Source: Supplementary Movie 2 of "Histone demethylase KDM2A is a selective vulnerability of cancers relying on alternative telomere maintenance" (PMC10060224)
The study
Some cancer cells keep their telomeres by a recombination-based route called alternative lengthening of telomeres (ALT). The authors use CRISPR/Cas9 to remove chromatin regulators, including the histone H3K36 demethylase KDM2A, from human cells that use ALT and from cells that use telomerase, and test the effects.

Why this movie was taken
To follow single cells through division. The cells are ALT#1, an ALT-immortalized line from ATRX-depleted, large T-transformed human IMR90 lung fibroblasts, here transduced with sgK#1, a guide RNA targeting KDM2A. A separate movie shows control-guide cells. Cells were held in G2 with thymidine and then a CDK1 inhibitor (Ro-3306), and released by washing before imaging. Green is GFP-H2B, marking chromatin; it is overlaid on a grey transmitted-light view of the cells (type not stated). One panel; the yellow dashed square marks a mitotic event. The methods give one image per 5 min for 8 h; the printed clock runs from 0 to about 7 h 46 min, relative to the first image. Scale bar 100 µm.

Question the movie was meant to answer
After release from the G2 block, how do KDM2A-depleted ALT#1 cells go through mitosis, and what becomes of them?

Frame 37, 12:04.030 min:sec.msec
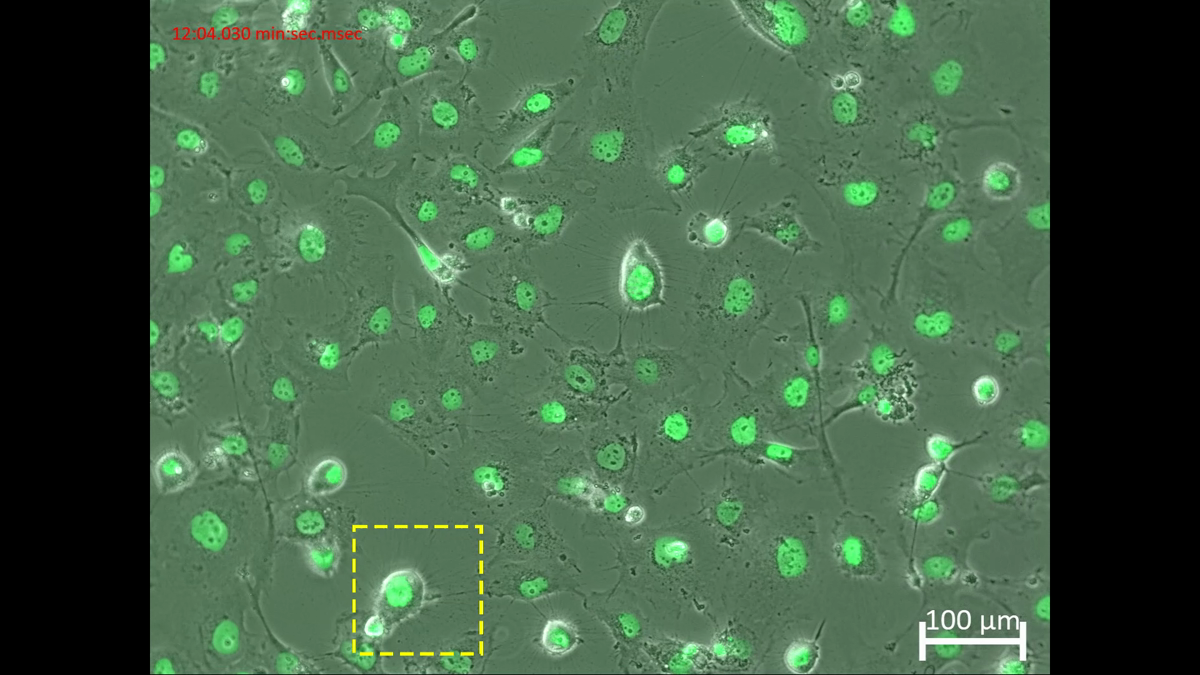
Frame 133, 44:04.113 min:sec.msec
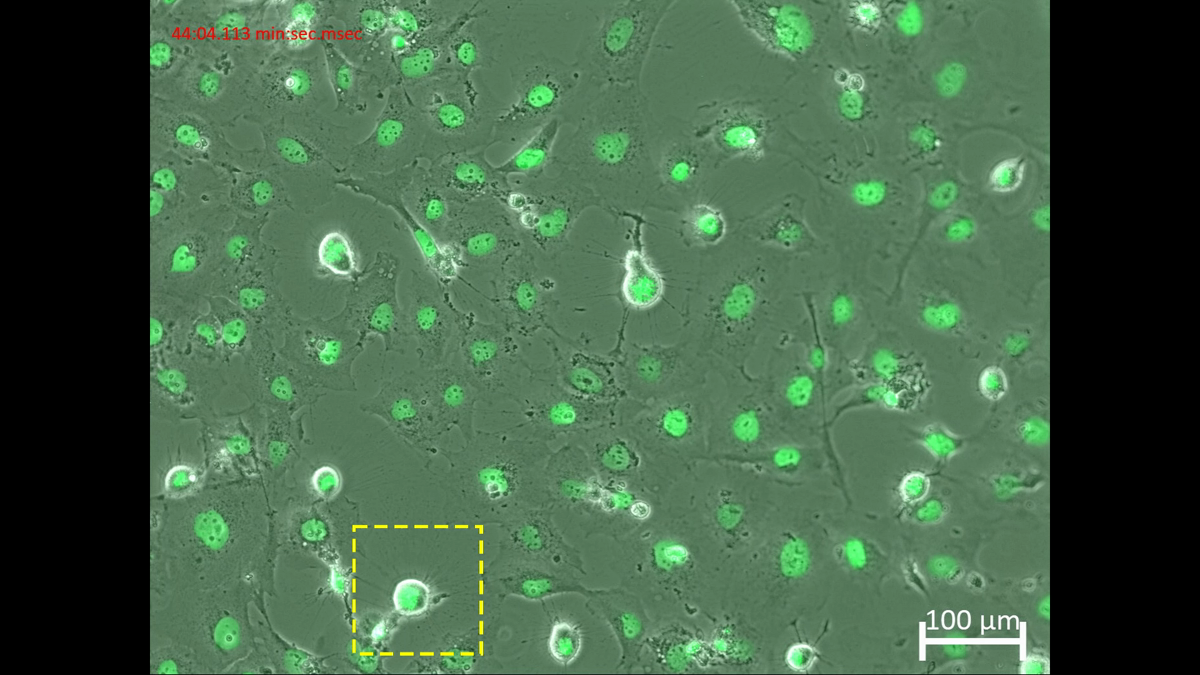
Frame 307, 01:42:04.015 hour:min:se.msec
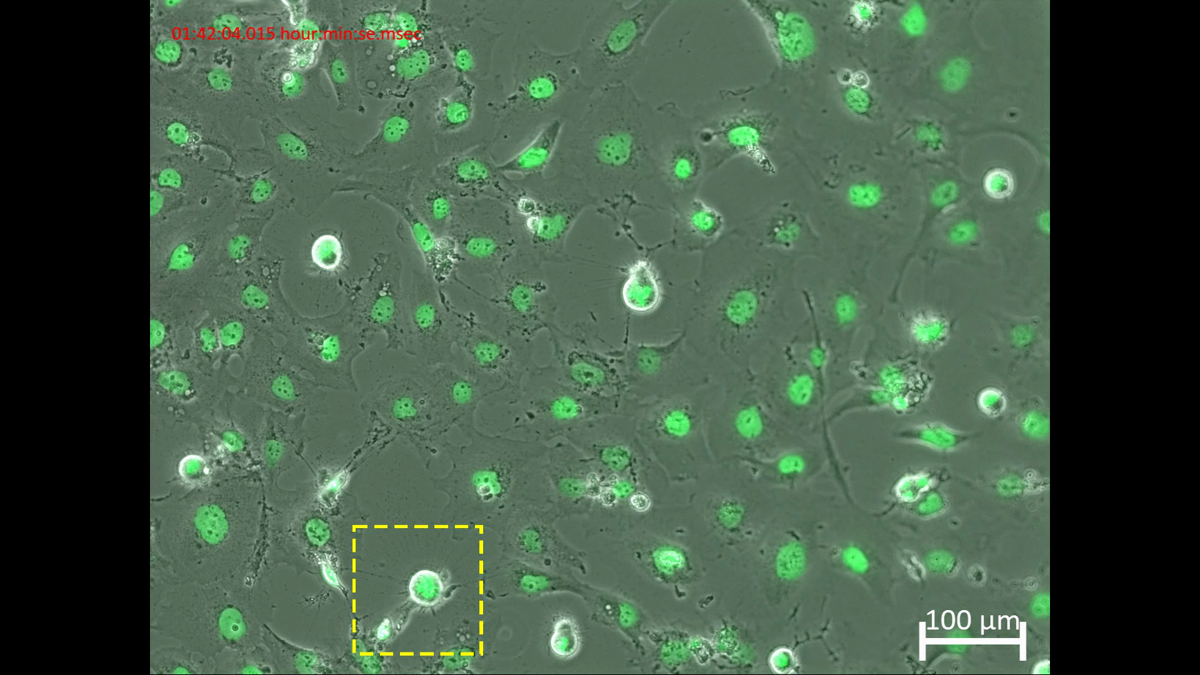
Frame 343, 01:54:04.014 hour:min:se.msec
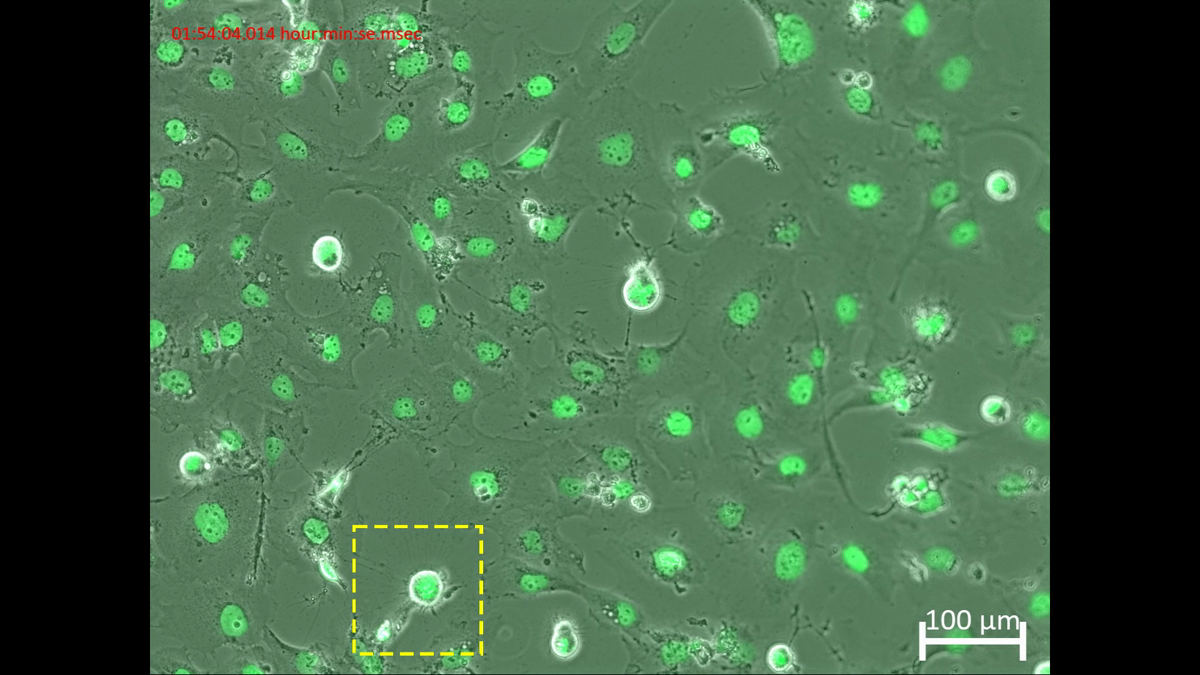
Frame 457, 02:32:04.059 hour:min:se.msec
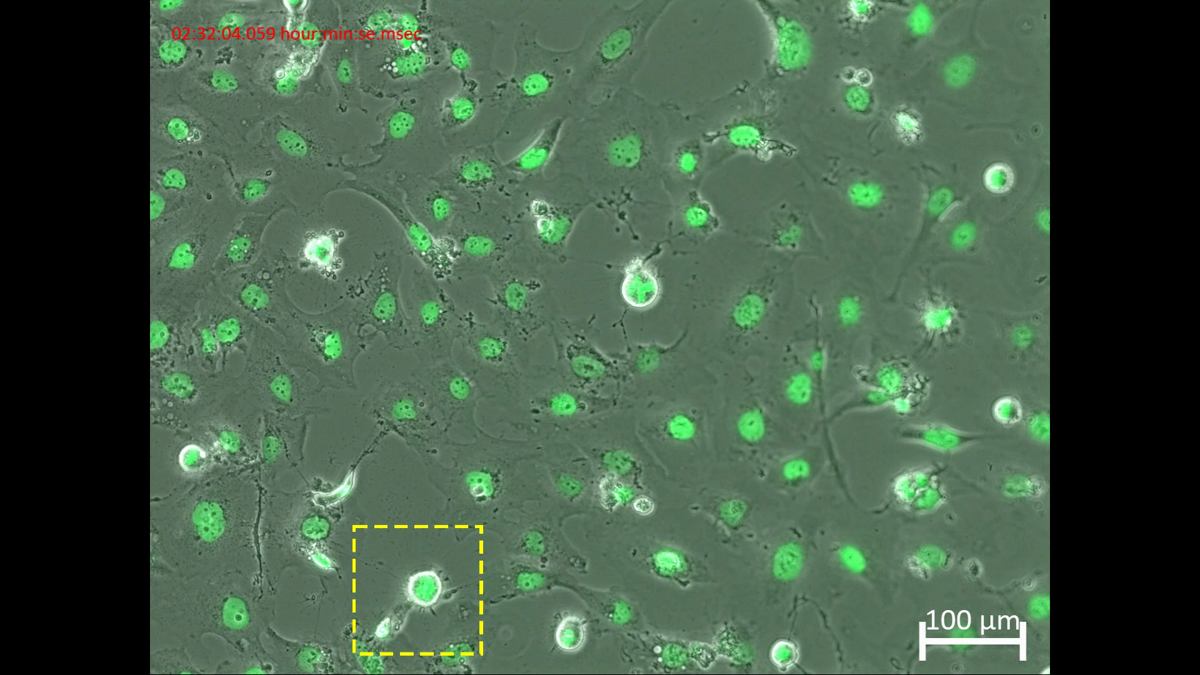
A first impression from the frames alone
The cell that stalls and scatters its chromatin has about twice the mitotic chromatin area of the cell that divides in two. By the areas in the notes, the boxed cell's H2B region is about 900 µm² before condensation and 630 µm² after. The late-entering cell goes from about 530 to 290 µm². The larger one holds for about four hours and exits into several lumps; the smaller one makes a single straight plate and reaches anaphase about 75 minutes after condensation. It is established that polyploid cells often carry extra centrosomes. Inference: DNA content inherited from earlier failed divisions, rather than the guide itself, could set who stalls and who goes multipolar, so failure would breed failure in this line. This rests on two cells, and compaction stage, viewing angle and glare also affect projected area.

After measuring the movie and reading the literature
Biggest nuclei may split many ways, without longer stalls
Among 34 dividing cells in two movies, the few with the largest nuclei tended to break their chromosomes into more than two groups, but nuclear size showed no link to how long a cell stayed stuck in division.

Two limits come first. No DNA stain or centrosome marker exists here, and no cell was followed from one failed division into its next, so ploidy and 'failure breeds failure' are untested. And the half of the idea that could be tested directly, that size sets who stalls, came out against the reader.

The two-cell contrast is real. The boxed cell has a large nucleus, rounds near 25 min, stays round until about 284 min, and breaks into at least five chromatin clumps. A smaller neighbour condenses at 372 min and separates in two by 450 min. At one fixed threshold the areas are about 720 then 450 µm², against 430 then 200 µm². A local threshold cuts the pre-mitotic ratio to 1.2, the smaller plate is seen edge-on, and much of the large cell is saturated.

I then measured 34 mitoses with a usable end, 10 knockout and 24 control. Seven left in more than two clumps. They had larger pre-mitotic nuclei than the other 27 (p=0.015); above 400 µm² it was five of six, below it two of 28. Control cells 135 and 63 did it, so KDM2A loss is not required. The link is fragile: a second size measure keeps the pooled difference (p=0.019) but gives four of nine against three of 25; counting four ambiguous control cells as multi-clump gives p=0.067-0.077; neither movie alone is significant by that second measure. Calls were unblinded. Cells with doubled genomes and no working p53 are known to divide multipolar, so a true link would be expected, not surprising.

Stalling does not follow size. The correlation is near zero by both measures (rho -0.08 and 0.11), although up to about 0.4 cannot be excluded. Of 13 cells held three hours or more, 12 had nuclei of 346 µm² or less; the boxed cell is the exception. Several large cells left within two to three hours.

Size does not replace the guide. Entering nuclei are equally large in both movies, and small knockout cells still tend to fail (bipolar 2 of 6 against 17 of 22, p=0.064, a trend).

The paper gives percentages of abnormal mitosis and death, from many more cells, and these stand. Its knockout example in Fig. 5h appears to be this large cell, shown beside a smaller control nucleus; by size it is not typical of entering cells. Seen: size tracks multi-clump exit, weakly, but not hold time, in one field per guide. Inferred: extra DNA and centrosomes. DNA stain and centrin labelling would decide.

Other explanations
(a) Size explains the guide effect: about 7%. Against: equal entering sizes; small knockout cells still fail (4 of 6 not bipolar).

(b) KDM2A loss through tangled telomere clusters causes stall and scattering, as the paper argues: about 60% as main cause of the knockout excess. For: paper's 83/112 against 32/134 aberrant; trend in small cells here. Against as full cause of multi-clump exit: control cell 135 (large by both measures) and control 63 do it too. Also, 7 of 24 control cells held 180 min or more. My own hold-time comparison between movies is not significant (medians 197 and 104 min, p=0.13).

(c) The thymidine and 16 h Ro-3306 block, or cohesion fatigue or pole splitting during a long hold: about 20%. For: long holds occur in controls. Against: large cells 39, 135, 43, 63 scatter after 116-158 min, while small cells held 180-278 min (knockout 78, 101; control 43, 53) exit two ways.

(d) Saturation, halo or edge-on view makes the size-multipolar link: about 10%. It does inflate the mitotic ratio, and the mitotic-area p=0.0005 is partly circular because scattered chromatin is wider.

(e) Brighter H2B makes nuclei look larger: about 15% contribution. Half-maximum outlines shrink the boxed:late ratio to 1.23 but keep the group difference.

(f) Chance or my choice of outcomes, with 7 events: about 25%.

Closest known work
Nearest: PMC3208627 (opened in passages). Live imaging of human and mouse tetraploid cells; loss of p53 function raises multipolar mitosis 2- to 33-fold by weakening centrosome clustering. Same: larger-genome cells without p53 function divide multipolar (that large T inactivates p53 is established knowledge). Differs: ploidy known there; not ALT, no KDM2A, no spontaneous size variation. Left as new: only that, in this ALT#1 line, nuclear size tracked multi-clump exit but not hold time, in 34 cells.

PMC11287020 (opened in passages): after induced genome doubling, cell lines differ in centrosome clustering or multipolar division.

PMC6721694 (opened in passages): heat-made polyploid cells divide multipolar; slippage or failed cytokinesis sets the rate. Same 'failure leads to failure' logic; different cells and cause.

PMC554097, PMC9959281, PMC7272426 (not opened; search text): genome doubling, extra centrosomes, instability.

PMC10060224: source. Search 38 returned no other KDM2A-centrosome or ploidy paper.

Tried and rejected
Integrated GFP-H2B as DNA content: rejected for saturation, halo overlap, changing display background and variable expression. Its link to multi-clump exit (p=0.0035) is thus not used; against hold it was rho 0.26, p=0.23. Halo-only hold times failed on several cells; strips every 4-8 min replaced them. Mitotic area as ploidy proxy: circular and view-dependent. ALT#2 movies: weak GFP and crowding gave poor areas. Two quick collapses (knockout 80, control 37) left out; adding them changes nothing. Four ambiguous control cells (49, 128, 139, 145) left out at first; counting them as multi-clump weakens the link to p=0.067-0.077. First full segmentation gave no output.

